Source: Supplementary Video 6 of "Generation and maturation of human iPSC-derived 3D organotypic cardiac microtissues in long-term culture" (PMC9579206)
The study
The authors differentiate human induced pluripotent stem cells towards the cardiac lineage as a 2D monolayer, dissociate them on day 15 and let them aggregate without a scaffold in round-bottom low-attachment wells. The resulting 3D microtissues (hOCMTs) are kept for weeks and tested for cell composition, structure, metabolism and drug response.

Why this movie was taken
It belongs to a set of before-and-after recordings with cardioactive drugs on day 50. This is the recording after the maximum dose, 1 µM, of isoproterenol, a beta-adrenergic agonist; its partner, Video 5, is the same condition at 0 µM. The drug was added to the medium and incubated for about 10 to 20 min before filming. Single panel, transmitted light on a confocal microscope at 37 °C, with no fluorescent marker, so grey levels show only how much light passes. Such sequences were taken at the equivalent of 60 frames per second for 15 s. Scale bar 200 µm. The caption does not say which iPSC line was used or identify the separate bodies in view.

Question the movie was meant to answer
What contractile movement, if any, does the microtissue show in isoproterenol, and with what rate and amplitude?

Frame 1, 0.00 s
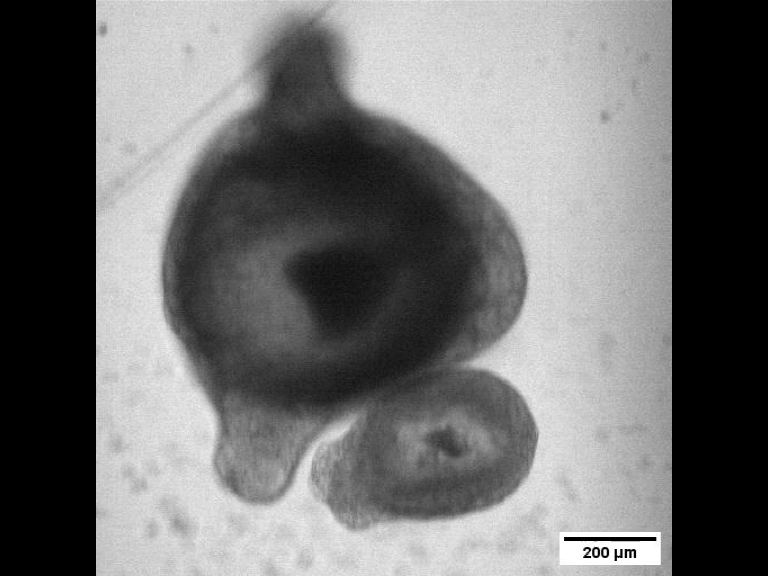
The system is a self-assembled human cardiac microtissue. Cardiomyocytes and probably other cardiac-lineage cells have aggregated without a scaffold into a compact body roughly 0.8 mm across, with paler lobes bulging from its margin and a neck-like outgrowth extending out of focus. A smaller body, about 0.5 mm long, lies against it; whether the two are fused or electrically coupled cannot be told here.

In such tissues, spontaneously depolarising cells normally trigger action potentials that spread through gap junctions. Calcium enters, the sarcoplasmic reticulum releases more, and the sarcomeres shorten together, pulling on the whole mass. Isoproterenol tests whether the cells have working beta-adrenergic receptors. Through cAMP and protein kinase A it should speed pacemaking, enlarge calcium transients and hasten relaxation, so a responsive tissue should beat faster and often harder.

After 10 to 20 minutes in 1 µM drug, the tissue is intact, with smooth, continuous outer borders. Its centre passes little light, which fits thick, dense tissue, though a necrotic core or debris could look similar. Both bodies have a paler zone around a dark centre, perhaps a cavity or looser tissue. One frame cannot show whether the muscle is contracted or relaxed; the pale lobes and outer edges should reveal any shortening.

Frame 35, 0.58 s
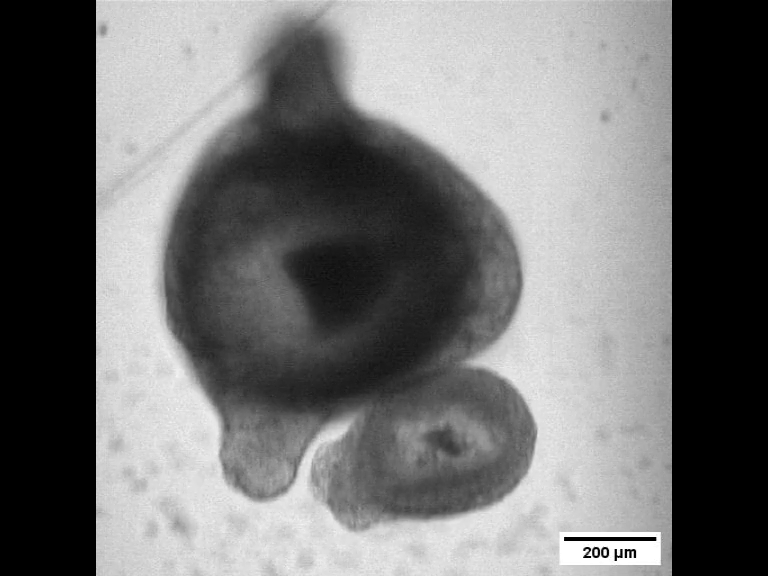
The microtissue begins a beat. It stays still for about the first half second, so the opening frame showed relaxed muscle. Then, between 0.48 and 0.58 s, the main body shortens abruptly. The pale lobe on its flank pulls in by roughly 10 µm, the lobe beside the smaller body narrows and is drawn up toward the main mass, and the dense core is carried about 10 µm toward the neck. Debris in the medium stays put, so this is tissue movement, not stage drift.

Regions hundreds of micrometres apart start moving within the same 0.1 s, which suggests a fast electrical wave through coupled cardiomyocytes, with calcium release then engaging the sarcomeres. The opposite margin has moved in by less than 2 µm, so the wall does not shorten evenly. Overall width falls by only about 1.5%, though the beat may not have peaked everywhere. Dense, possibly non-muscle tissue could also limit shortening.

The smaller body shifts only about 3 µm, and could simply be tugged by its neighbour. One onset gives no rate, and without the 0 µM recording none of this can be credited to isoproterenol.

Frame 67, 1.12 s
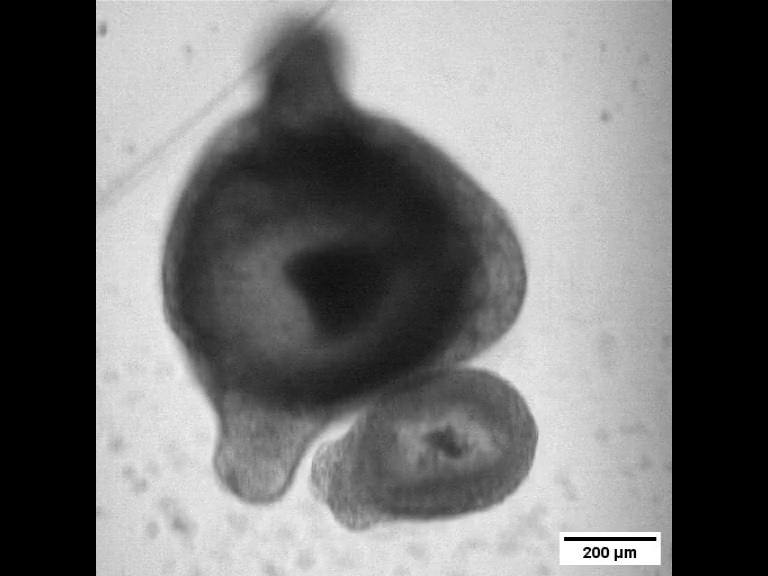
The microtissue completes its first visible beat and relaxes region by region. The flank lobe is already moving outward by 0.66 s, so it peaked near 0.58 s. The margin opposite it peaks later, about 5 µm inward near 0.71 s, when the flank has largely recovered. Shortening therefore shifts across the tissue, although a sideways swing of the whole mass could add to this. The lobe beside the smaller body regains about 12 µm of width, mostly by 0.85 s, and the dense core slides about 11 µm back away from the neck.

Underneath, SERCA and sodium–calcium exchange are probably clearing calcium, cross-bridges detach, and the stretched matrix and cells recoil. Beta-adrenergic signalling is known to speed this by phosphorylating phospholamban and troponin I, but whether it does so here needs the 0 µM comparison.

The core is back by 0.85 s, but the shoulder between neck and flank is still about 7 µm inward then and 2 µm at 1.12 s, a slow recoil that probably reflects viscous tissue. No second beat starts, so this cycle exceeds about 0.6 s, or is slower than 100 beats per minute. The smaller body again moves too little to show a beat of its own.

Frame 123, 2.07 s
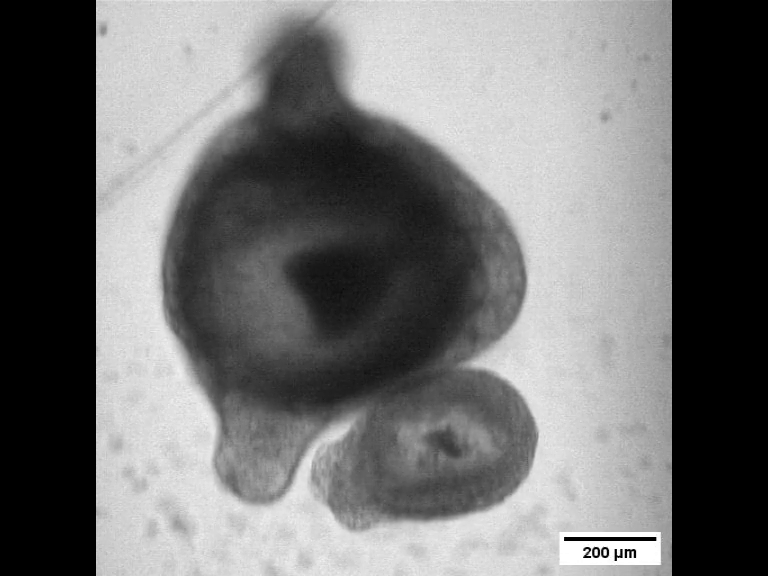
The microtissue fires a full second beat. The outlines stay at rest to 1.60 s, then the flank lobe pulls in by about 10 µm, peaking near 1.67 s. The lobe beside the smaller body narrows by about 14 µm, and the dense core moves about 11 µm toward the neck. By 1.75 s the flank has recovered most of this, while the opposite margin is near its own later peak of about 5 µm. By 1.92 s most of the movement has reversed, and at 2.07 s the tissue is close to its resting shape.

The excursions match the first beat to within about 1 µm, so a similar amount of muscle is probably recruited with similar calcium release. Onset to onset is about 1.09 s, or 55 beats per minute. The long quiet phase suggests slow pacemaker depolarisation, rather than slow relaxation, sets the rate. One interval without the 0 µM recording cannot show whether isoproterenol raised it. The smaller body still shows no clear beat of its own.

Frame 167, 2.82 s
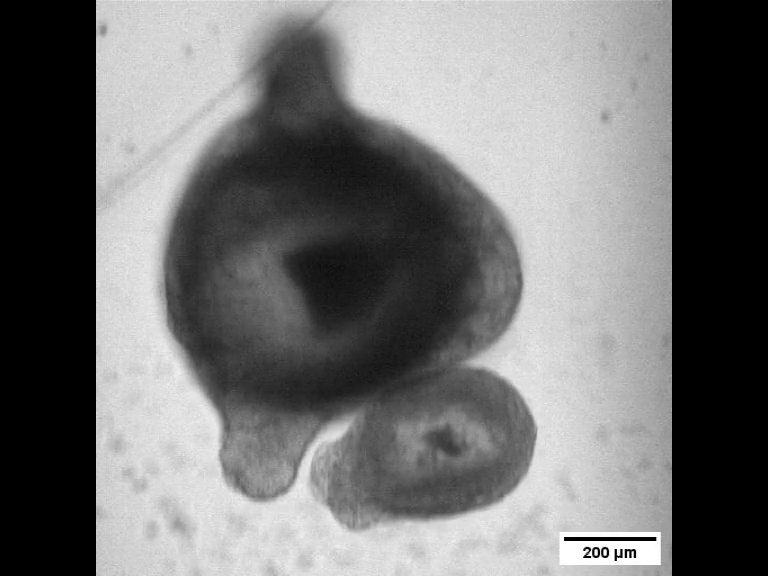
The microtissue fires a third beat, starting near 2.74 s after resting in near-still outlines from 2.07 to 2.70 s. By 2.82 s the flank lobe has pulled in by roughly 9 µm and the opposite margin by about 2 µm. The lobe beside the smaller body has narrowed by about 14 µm and is drawn up by about 7 µm, while the dense core has moved about 11 µm toward the neck. The core therefore shifts as much as the flank, so shortening draws the body toward the neck as well as inward from the sides. The pattern and size match the first two beats, so the same coupled muscle is probably recruited each time.

The two intervals so far are about 1.09 and 1.13 s. The mean is about 1.1 s, or 54 beats per minute, consistent with one regular pacemaker source. The smaller body moves only about 3 µm toward the main mass, so passive tugging remains likely. Isoproterenol's contribution still needs the 0 µM comparison.

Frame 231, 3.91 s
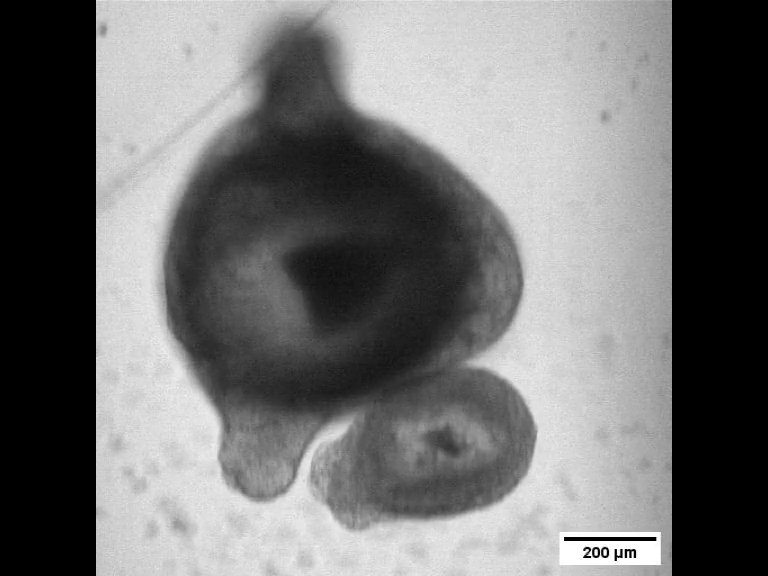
The microtissue finishes its third beat, rests and fires a fourth, so a steady rhythm is now well supported. By 3.01 s the flank lobe has sprung almost fully back, while the lobe beside the smaller body is still about 6 µm narrow, the opposite margin about 4 µm inward and the shoulder near the neck about 10 µm inward; most of this is gone by about 3.18 s. The first two beats showed the same lag. It involves several regions, so slower calcium removal, softer, more viscous tissue or the main mass swinging back could all contribute.

The outlines then stay nearly still to 3.72 s. By 3.91 s the flank lobe is again pulled in by about 9 µm, and the other lobe is narrowed, slightly less than at 2.82 s, because the beat is caught just past that lobe's peak.

Three intervals now average about 1.10 s, or 54–55 beats per minute, with no visible skipped or extra beat. One dominant pacemaker region probably sets this pace. The smaller body moves about 3 µm in step with its neighbour but hardly changes its own shape, so passive tugging is more likely than coupled contraction.

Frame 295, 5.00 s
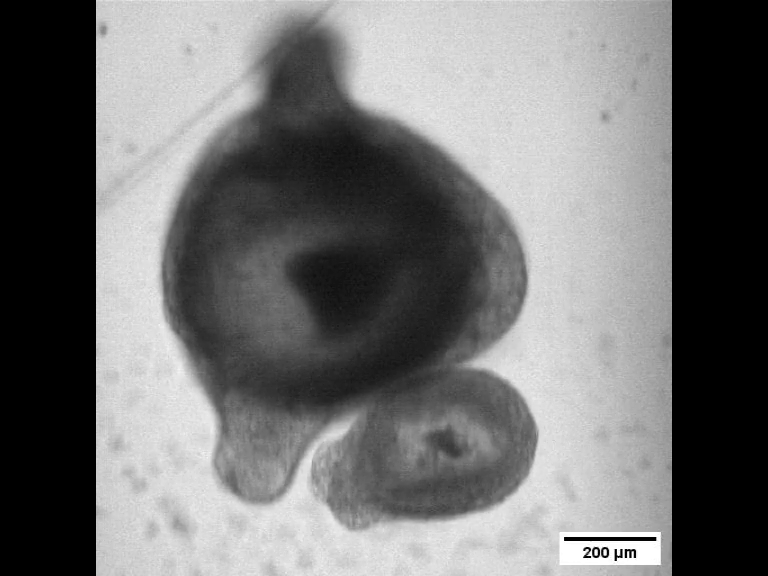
The microtissue relaxes from its fourth beat and then waits in diastole, with no fifth beat visible by 5.00 s. The flank lobe is almost back at rest by 4.10 s, while the lobe beside the smaller body keeps widening until about 4.27 s. This lag now follows all four beats, so it is a regional property rather than a chance of sampling. The dense core slides back about 11 µm over the same time.

From about 4.27 s most outlines hold still, with only the last couple of micrometres of shoulder recoil, so calcium is probably low. Full return to the resting shape argues against tension building up between beats.

The fourth beat began near 3.82 s, so the tissue has now waited about 1.18 s, longer than any of the earlier cycles of 1.08–1.13 s. The pacemaker is therefore already late, probably because its diastolic depolarisation has slowed or its impulse has not reached the bulk of the muscle; neither can be seen here. The smaller body returns only about 3 µm and shows no beat of its own during the wait.

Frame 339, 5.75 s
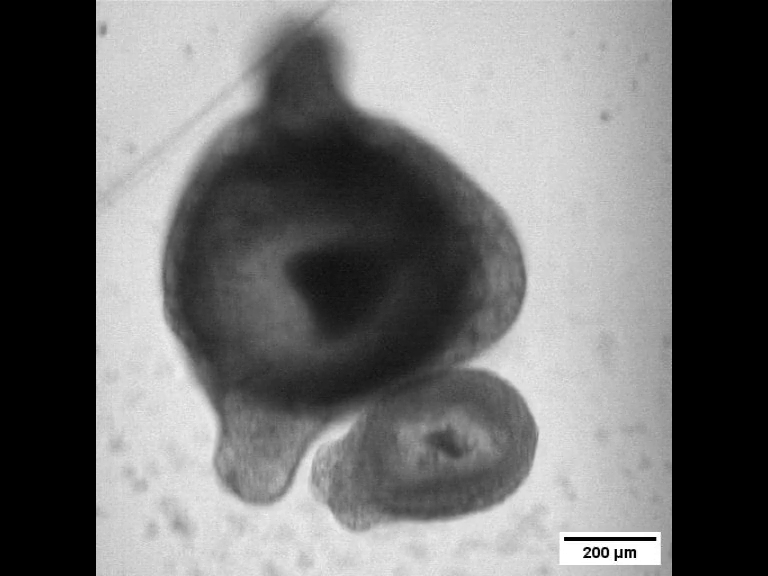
The microtissue fires its fifth beat late and is partly relaxed again by the end of this interval. It stays at rest to 5.37 s. By 5.49 s the flank lobe has moved inward by about 9 µm and the opposite margin by about 2 µm, the other lobe has narrowed by about 13 µm, and the dense core has shifted 11 µm toward the neck. The flank is already returning by 5.63 s, while the opposite margin, the lobe and the shoulder lag. At 5.75 s the shoulder is still about 6 µm inward. The beat is of ordinary size, so the delay did not weaken it and strengthened it little, if at all.

This interval is about 1.57 s, against roughly 1.1 s before, so the earlier claim of a steady rhythm needs revising: the tissue paused. Because this is less than twice the usual interval, a single dropped beat from an otherwise regular pacemaker fits poorly. Slower depolarisation or a shift in the leading pacemaker is more likely. Whether the overall pace reflects isoproterenol still depends on the 0 µM comparison. The smaller body moves only with its neighbour.

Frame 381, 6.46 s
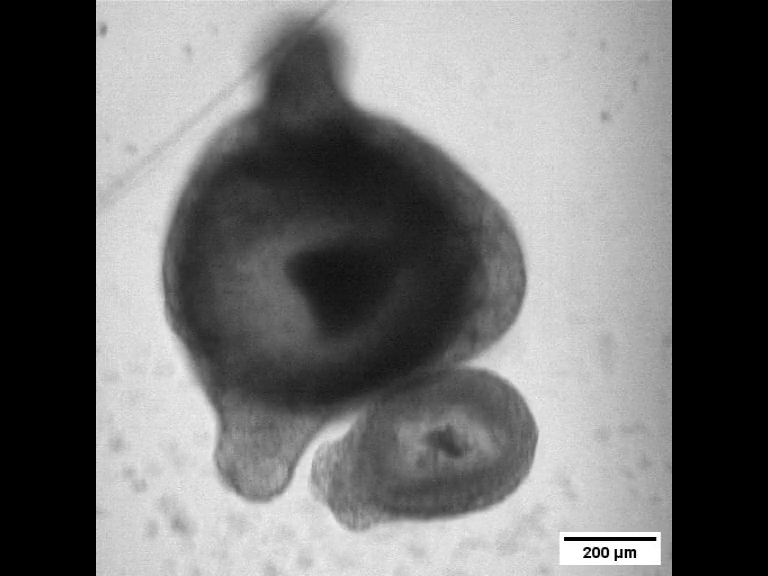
The microtissue rests, then most likely starts a sixth beat. After the last slight refilling, its outlines hold still from about 5.87 to 6.34 s. At 6.46 s the lobe beside the smaller body has been drawn up by several micrometres and changed shape slightly, and the dense core has shifted a little. The flank lobe is still near its resting position, so the beat is probably caught early.

If so, part of the tissue moves before the flank, perhaps because it is activated sooner or tugged by contracting muscle nearby. This makes late activation a weaker explanation for that lobe's slow relaxation, leaving slower calcium removal or softer tissue.

The onset follows the fifth by about 0.85–1.09 s, so the long pause did not persist, which fits a transient pacemaker delay. Over five intervals the mean is about 1.15–1.20 s, or 50–52 beats per minute. The smaller body shows no clear beat of its own.

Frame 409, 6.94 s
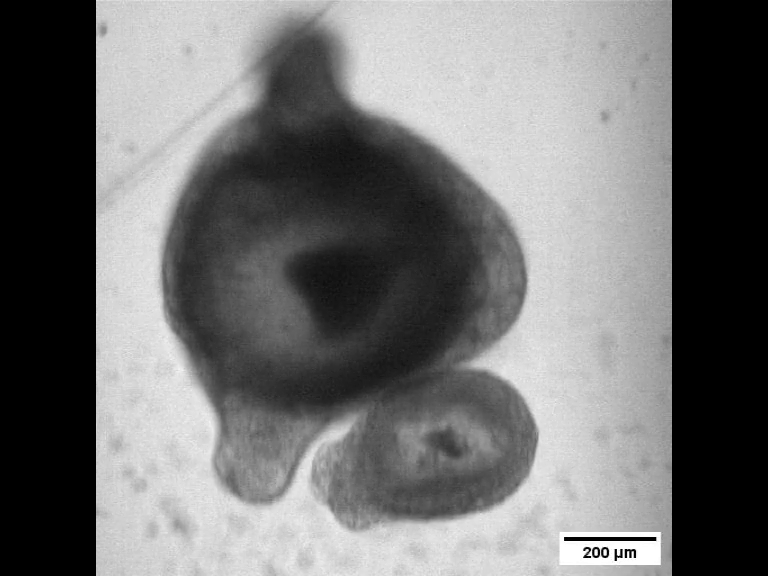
The microtissue completes its sixth beat and returns almost to rest, which confirms the early movement at 6.46 s as a true contraction. The flank lobe moves in by about 9 µm, peaking near 6.53 s, and the dense core shifts about 10 µm toward the neck, so the beat is of ordinary size. The flank is close to rest again by 6.62–6.70 s. The lobe beside the smaller body regains its length on the same schedule but widens only until about 6.79 s, and the shoulder is slower still. By 6.94 s only about 2 µm of shoulder displacement remains.

The lobe's tip starts moving no more than a few hundredths of a second before the flank, so activation is nearly simultaneous. Because its length recovers as early as the flank and only its width lags, slow calcium removal throughout the lobe is less likely. Softer tissue, or pulling by the main mass as it slides back, fits better.

Recovery still takes roughly a quarter of a second for most of the tissue, with no obvious shortening from earlier beats. The smaller body moves too little to show a beat of its own.

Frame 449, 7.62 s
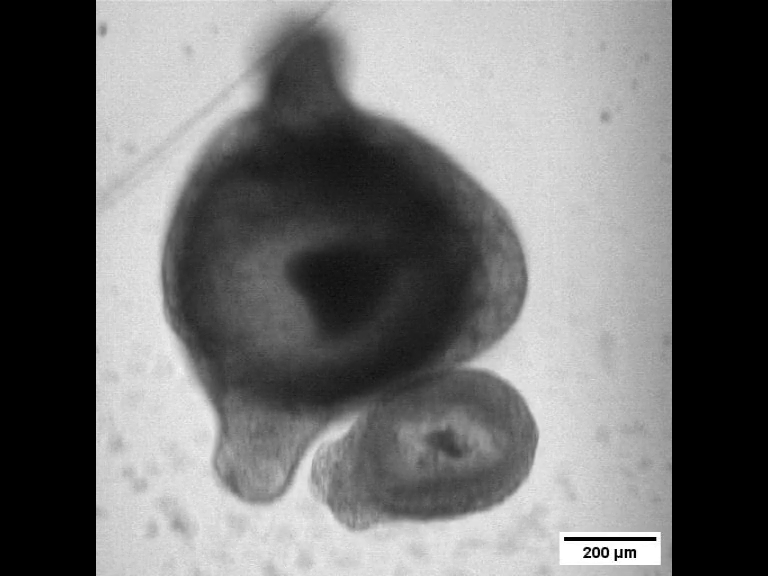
The microtissue stays in diastole through the whole interval, and no seventh beat has begun by 7.62 s. The flank lobe, the opposite margin, the dense core and the lobe beside the smaller body all hold their resting positions to within about 1 µm, apart from a very slow last outward creep of the flank and shoulder. That creep suggests the tissue relaxes a little further when given more time, probably through viscous recoil.

The sixth beat started near 6.47 s, so the tissue has now waited about 1.15 s. That is just beyond the usual cycles of 1.08–1.13 s, so the next beat is already slightly late. The stable resting shape again fits low calcium and detached cross-bridges, with a slow pacemaker depolarisation, invisible here, probably timing the next beat. The smaller body also stays still, showing no rhythm of its own while its neighbour rests.

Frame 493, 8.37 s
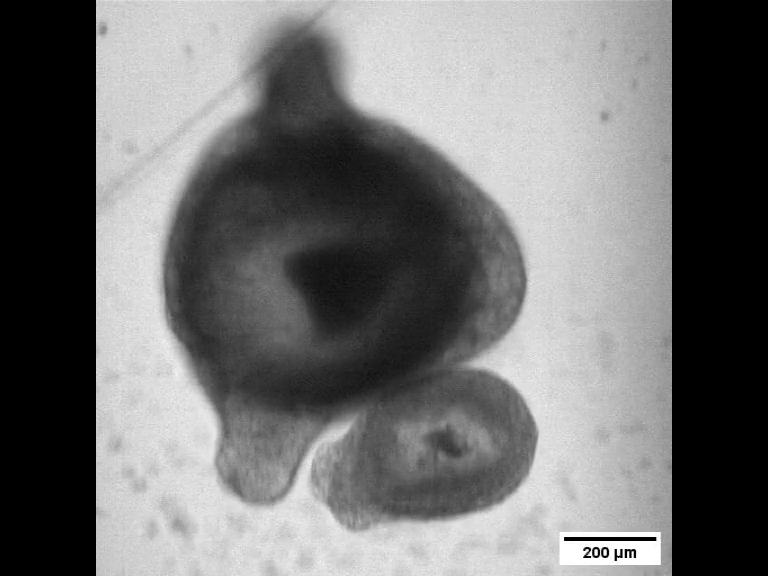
The microtissue stays in diastole until 7.99 s and only then fires its seventh beat. By 8.11 s the flank lobe is pulling in toward an excursion of about 10 µm, and the lobe beside the smaller body is narrower and drawn up. At 8.25 s the flank is already recovering, while the opposite margin is at its 5 µm peak and the shoulder and neck are still displaced. At 8.37 s relaxation is incomplete, with that margin about 3 µm and the shoulder about 9 µm inward, so the regions again shorten and relax at different times.

This interval is about 1.6 s, matching the pause before the fifth beat, so that pause was no isolated exception. The beat after it is of ordinary size. The tissue probably alternates irregularly between shorter and longer cycles, perhaps through competing pacemaker sites, variable conduction out of one site or unstable diastolic depolarisation; motion alone cannot separate these. Six intervals average about 1.26 s, or 48 beats per minute. The smaller body still shows no clear beat.

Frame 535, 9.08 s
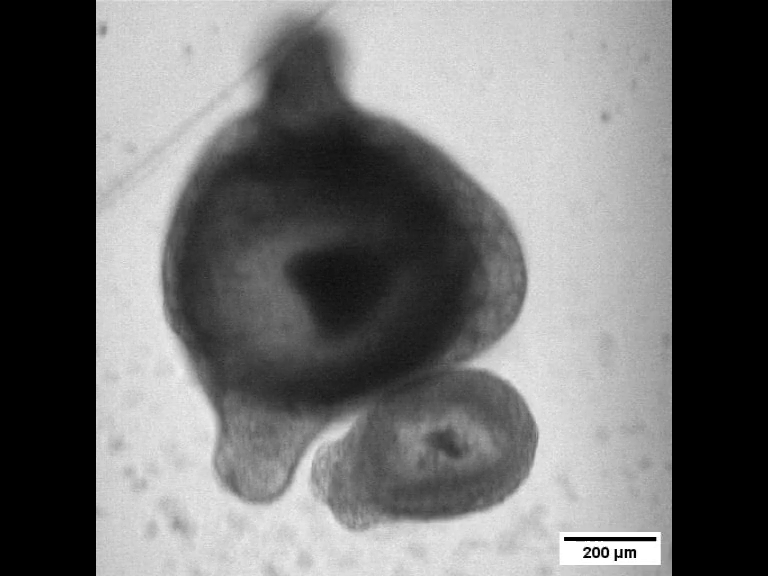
The microtissue finishes relaxing from its seventh beat and then rests, with no eighth beat visible by 9.08 s. The margin opposite the flank lobe and the lobe beside the smaller body each move outward by the last few micrometres, mostly by about 8.6 s, while the flank is already near rest at 8.37 s. This repeats the regional lag seen after earlier beats.

From about 8.6 s the outlines and dense core hold still. In other cardiac preparations, strong beta-adrenergic drive can overload the sarcoplasmic reticulum with calcium and cause small after-contractions. None shows here, although local calcium release too weak to move the tissue would be invisible.

The seventh onset fell between 7.99 and 8.11 s, so the current interval exceeds 0.97 s. That is still compatible with either the shorter cycles of about 1.1 s or the longer ones, so it does not yet test the irregular rhythm. The smaller body stays still as well.

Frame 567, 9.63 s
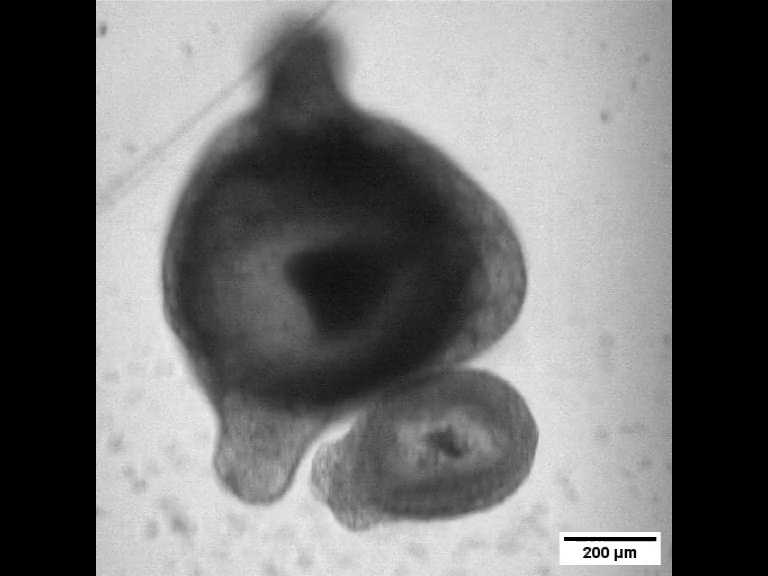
The microtissue fires its eighth beat and is back at rest well before 9.63 s. By 9.17 s the flank lobe has pulled in by roughly 8 µm, the lobe beside the smaller body has narrowed and the shoulder next to the neck has moved inward. The flank is nearly restored by 9.27 s, while the other lobe and the shoulder take until about 9.35–9.44 s, repeating the regional lag.

This interval is 0.97–1.18 s, a short cycle. Since the fourth beat the intervals have run long, short, long, short, so the rhythm looks more like paired beats than random irregularity, although four intervals are few. Competing pacemakers, progressively delayed conduction out of one site or triggered second beats could each produce this; motion cannot separate them. A similar pause next would support the pattern.

Seven intervals average about 1.21–1.24 s, or 48–49 beats per minute. The smaller body moves only a few micrometres with its neighbour.

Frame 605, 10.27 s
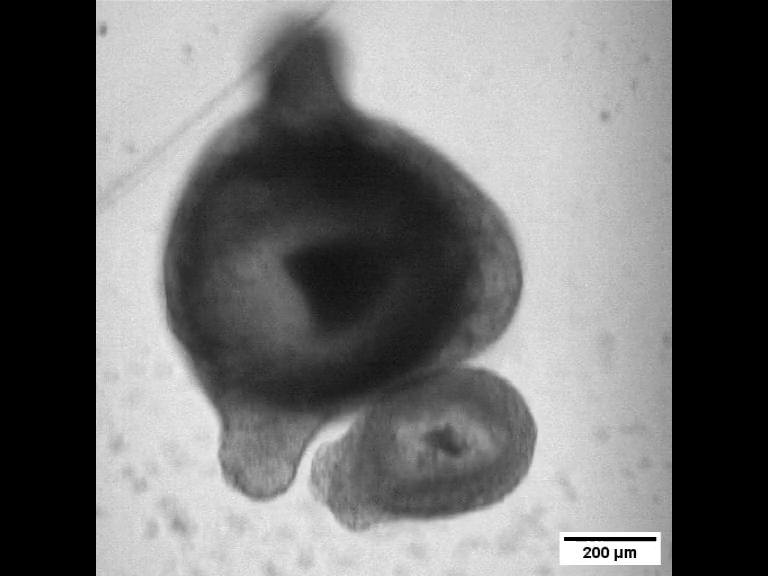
The microtissue rests and then fires its ninth beat on the short cycle, which breaks the long–short alternation. The outlines hold still to 10.17 s. By 10.27 s the flank lobe has pulled in by roughly 10 µm, the opposite margin by only about 1 µm, and the lobe beside the smaller body is narrower and drawn up by about 9 µm. The dense core has shifted about 10 µm toward the neck, so the same broad region of muscle is recruited as in earlier beats.

This interval is about 1.13 s, where pairing predicted a pause, so my paired-beat reading now looks weaker. A pacemaker running near 1.1 s with occasional pauses fits better; these could come from fluctuating diastolic depolarisation or intermittently slowed conduction out of the pacemaker site. Eight intervals average about 1.21 s, or 49–50 beats per minute. The smaller body shifts only about 3 µm in step, so passive tugging remains the simpler explanation, though weak coupling is possible.

